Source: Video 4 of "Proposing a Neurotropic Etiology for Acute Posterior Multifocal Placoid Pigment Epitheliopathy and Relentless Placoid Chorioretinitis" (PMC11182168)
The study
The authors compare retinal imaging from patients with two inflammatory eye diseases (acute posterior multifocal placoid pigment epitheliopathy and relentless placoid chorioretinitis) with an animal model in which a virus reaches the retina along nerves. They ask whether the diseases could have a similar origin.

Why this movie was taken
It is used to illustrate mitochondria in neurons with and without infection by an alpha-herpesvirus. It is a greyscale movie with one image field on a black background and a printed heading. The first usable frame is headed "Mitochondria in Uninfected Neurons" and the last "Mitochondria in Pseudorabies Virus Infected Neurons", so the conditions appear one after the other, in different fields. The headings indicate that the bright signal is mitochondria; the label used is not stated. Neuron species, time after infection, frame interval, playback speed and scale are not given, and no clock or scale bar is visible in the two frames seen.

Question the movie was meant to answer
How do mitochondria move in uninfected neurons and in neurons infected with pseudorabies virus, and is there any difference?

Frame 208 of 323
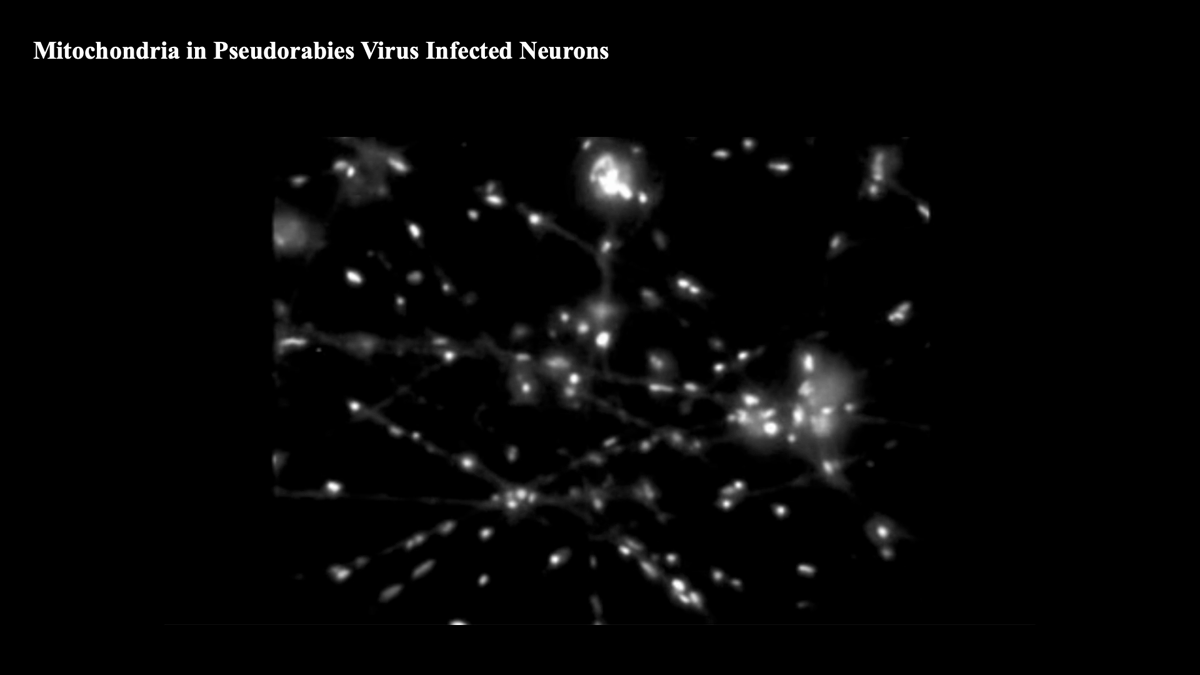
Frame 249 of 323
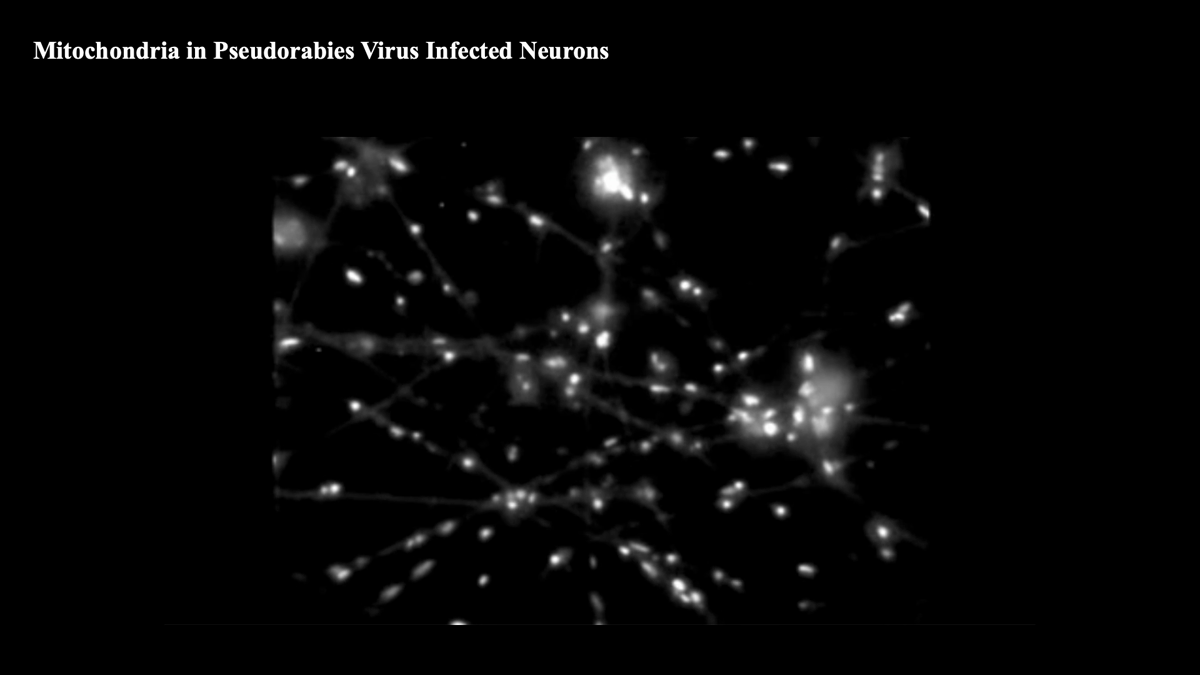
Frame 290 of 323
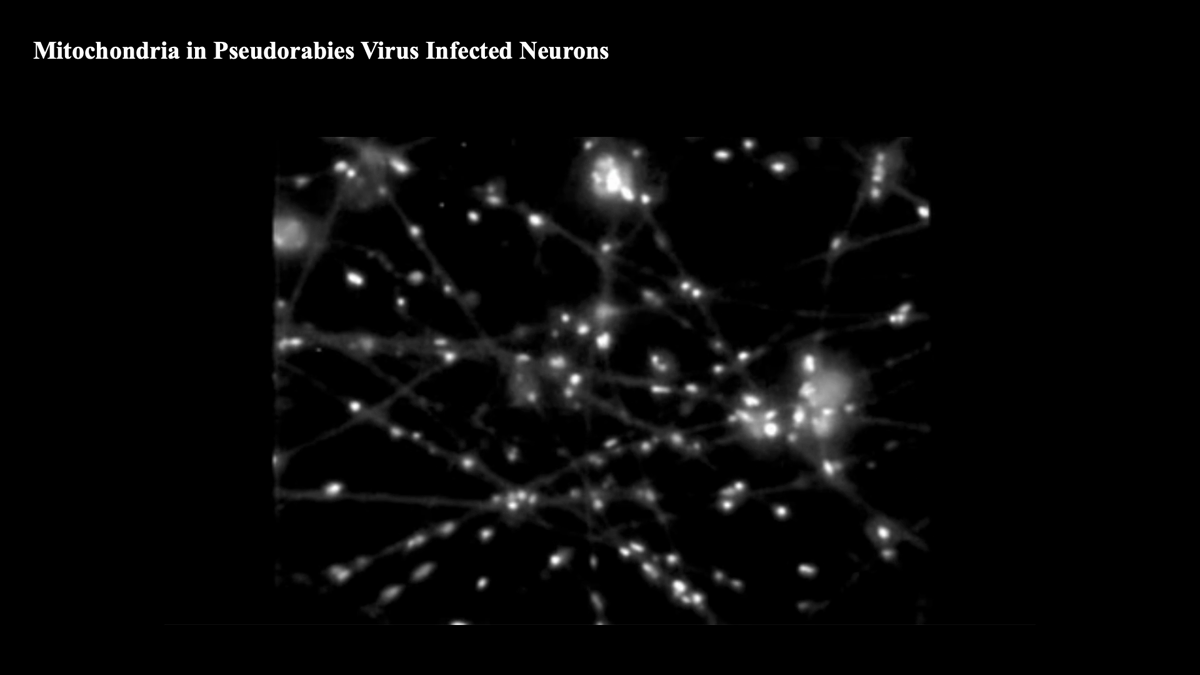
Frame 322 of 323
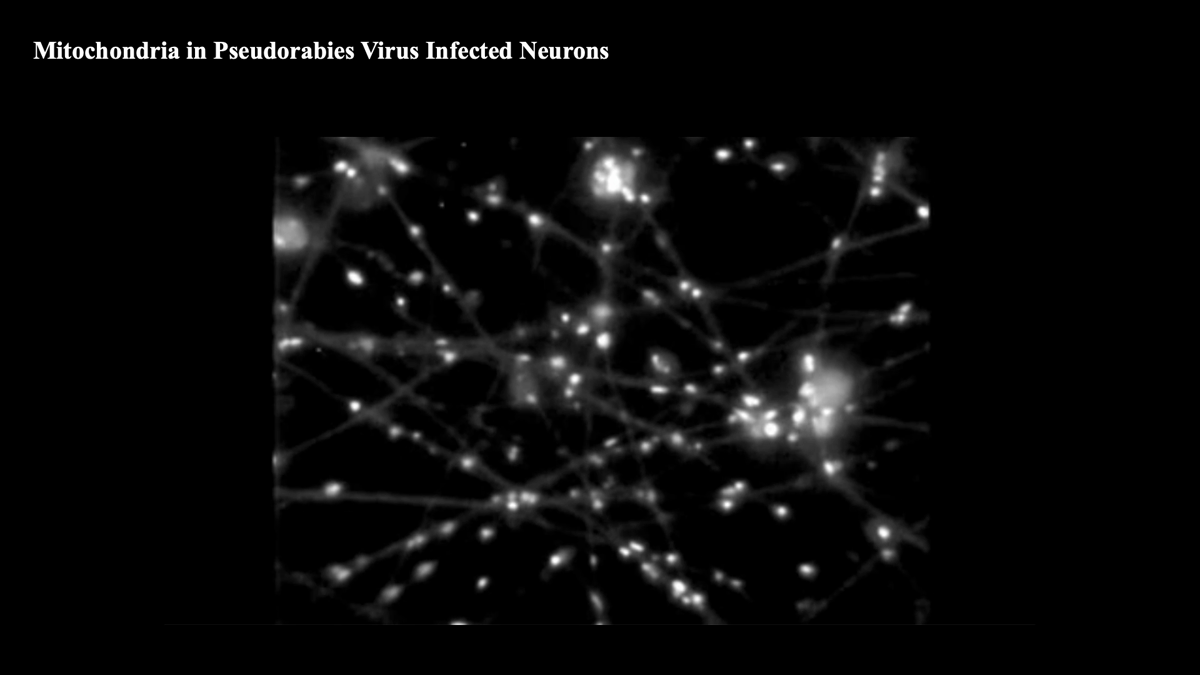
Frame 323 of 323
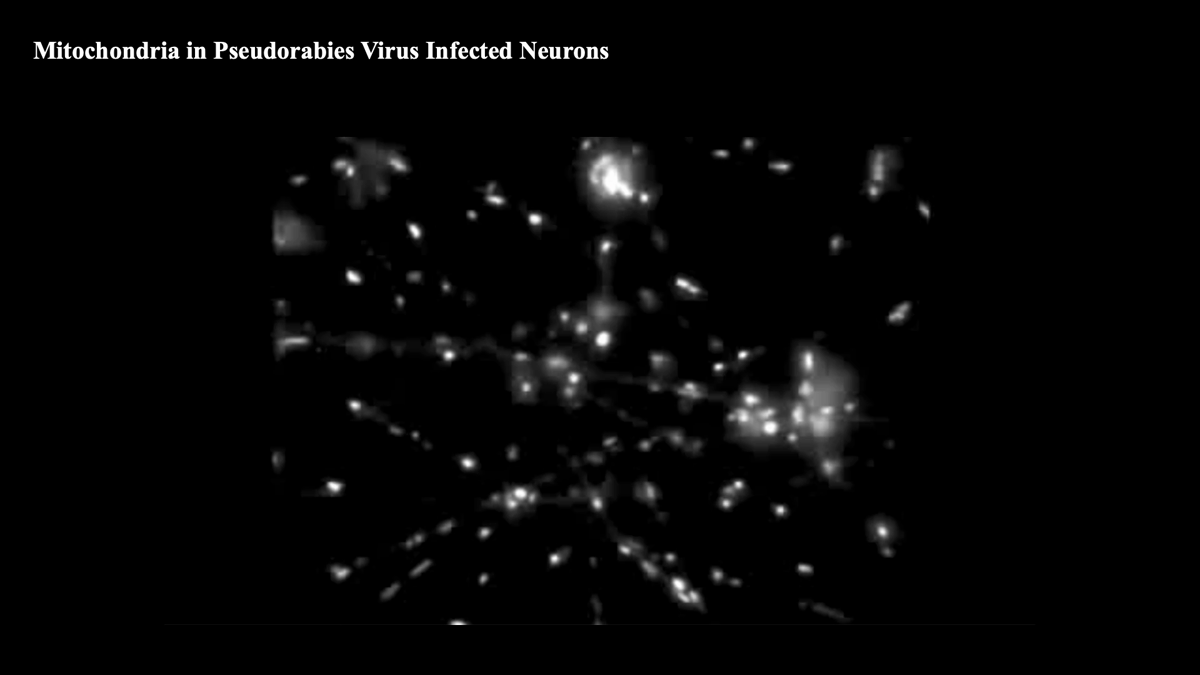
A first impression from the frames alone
The remaining mitochondrial movement is confined to swellings and rounded bodies. In the small swelling, a hazy signal resolves by about frames 230-249 into a bright curved body near one side, which then changes shape. In the central swelling a mitochondrion shifts by about its own length near frame 273. Mitochondria on thin neurites do not do this. Inference: swellings may have lost their ordered microtubule tracks, so organelles turn or drift freely there, while those in thin neurites are tethered or wedged. Arrest could then consist of two physical states.

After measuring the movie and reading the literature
Leftover mitochondrial movement is not confined to swellings
In one field of virus-infected neurons most mitochondria are nearly still, and the few that turn, shift or change shape are found both inside swellings and outside them, so the movement is not confined to swellings.

Two limits come first. The movie has one infected field and no label for membrane or microtubules, so what holds or frees a mitochondrion cannot be tested. And one measurement favours the first reader: with cell bodies removed, shifts above 5 pixels were found in 6 of 40 spots in swellings or nodes and 1 of 53 in thin neurites (p=0.04, uncorrected). At a stricter class cut this is 3 of 18 against 4 of 75 (p=0.13), and at least four of the eight looser-cut hits above 3 pixels show no visible movement when viewed and look like tracking switches.

The two events described are genuine. In a rounded swelling left of the large right-hand body, a two-lobed bright body lengthens, turns and then shortens, mainly between frames 221 and 249. It is already resolved by 178-185, and part of its early haze is a soft, held first frame. In a hazy central swelling, a spot moves about 16 pixels between frames 272 and 280 through intermediate positions, while the whole field drifts about 1.3 pixels over the segment.

Strict confinement fails. A change map made without choosing sites finds events elsewhere. A body beside a thin neurite turns at frame 184 and turns back. A rod in a neurite bundle lengthens or shifts at about 226-238, and an isolated spot shifts about 3 pixels and returns. A faint rod near the lower border glides from frame 179 and is gone by 184. It is not left over from the fade, but no neurite is visible under it, so that it travels on one is inferred.

For change of pattern, 8 of 69 broad-background spots and 11 of 99 thin-neurite spots exceed 0.15, with equal medians of 0.027. Among bright spots the medians differ marginally (0.025 against 0.015, p=0.05) but not at the stricter cut. The uninfected field gives 0.233, so the measure sees movement.

The best reading is movement that is reduced but not abolished, with remaining events both in swellings and outside. A bias to larger shifts in swellings is possible; loss of tracks or wedging is untested. Focus change may add to the sharpening and dimming.

The paper says only that infection leads to mitochondrial stasis, citing this video; Figures 1, 3 and 5 are clinical or retinal images. The nearest opened paper attributes altered mitochondrial dynamics in such neurons to calcium, Miro and kinesin-1. The likely original study could not be read, and the other movie opened has no neurons.

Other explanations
1. Two physical states, free in swellings and tethered in neurites. For: two clear swelling events and the looser-cut shift excess, 6 of 40 vs 1 of 53. Against: 8 of 69 vs 11 of 99 shape changes, turning beside a neurite, no microtubule or membrane label. Strict form about 5%; a bias to larger shifts in swellings about 15%.
2. Focus change. For: slight widening of some neurite spots (486,532 minor SD 1.8 to 2.1), dimming of the central spot, rising diffuse signal. Against as full account: the 16 px jump is local and spot 748,143 keeps width 1.9-2.0. About 10% as main cause; likely contributes to the sharpening of the small swelling and to widening of rod 425,568.
3. Encoding, held and repeated frames: explains part of the haze at 173-178 only.
4. Two different mitochondria in the central swelling: intermediate positions at 273-274 favour one; not excluded.
5. Rounding or shortening of mitochondria rather than movement: probably accounts for several rods.

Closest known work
Nearest opened: PMC3640521 (alphaherpesvirus spread review). Same: PRV-infected rat superior cervical ganglion neurons, altered mitochondrial dynamics with elevated calcium, Miro and kinesin-1. Differs: passages read do not separate swellings from neurites. After it nothing new remains that is established here; only a possible size bias in swellings.
Kramer and Enquist 2012, Cell Host Microbe, 'Alphaherpesvirus infection disrupts mitochondrial transport in neurons': probable origin of the footage (inference). Not read; the id tried, PMC3358700, was recalled from memory and is not in the open collection. A compartment analysis there cannot be excluded.
PMC9414512 (opened, passages): EHV-1 in murine neurons fragments mitochondria; different virus, no compartment motion in passages read.
PMC4949221 (opened, passages): vincristine lowers mitochondrial motility and fragments them before axon degeneration; no virus.
PMC13131845 (not opened, abstract opening): model of mitochondrial jamming and axonal swelling; no virus.
PMC6160218 (not opened, abstract opening): mitochondrial shape and available space in axons and varicosities.

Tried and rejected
Plain centroid tracking of 182 spots: largest displacements were jumps between faint or merged peaks, so patch decorrelation was used. A stricter centroid test was then run with cell bodies removed; it went partly against my reading and still suffers from switching between neighbours. First crop missed the swelling. Change map used as a search without chosen sites. Spot (485,580) at 266 moves only a little and is not used. The bottom rod was tested as cross-fade residue and that was rejected; a neurite beneath it was looked for and not seen. The difference near (655-690,390) between frames 175/323 and 176 may be encoding or real and is not counted. Not possible here: microtubule or membrane label, focal stacks, raw data, a second infected field.

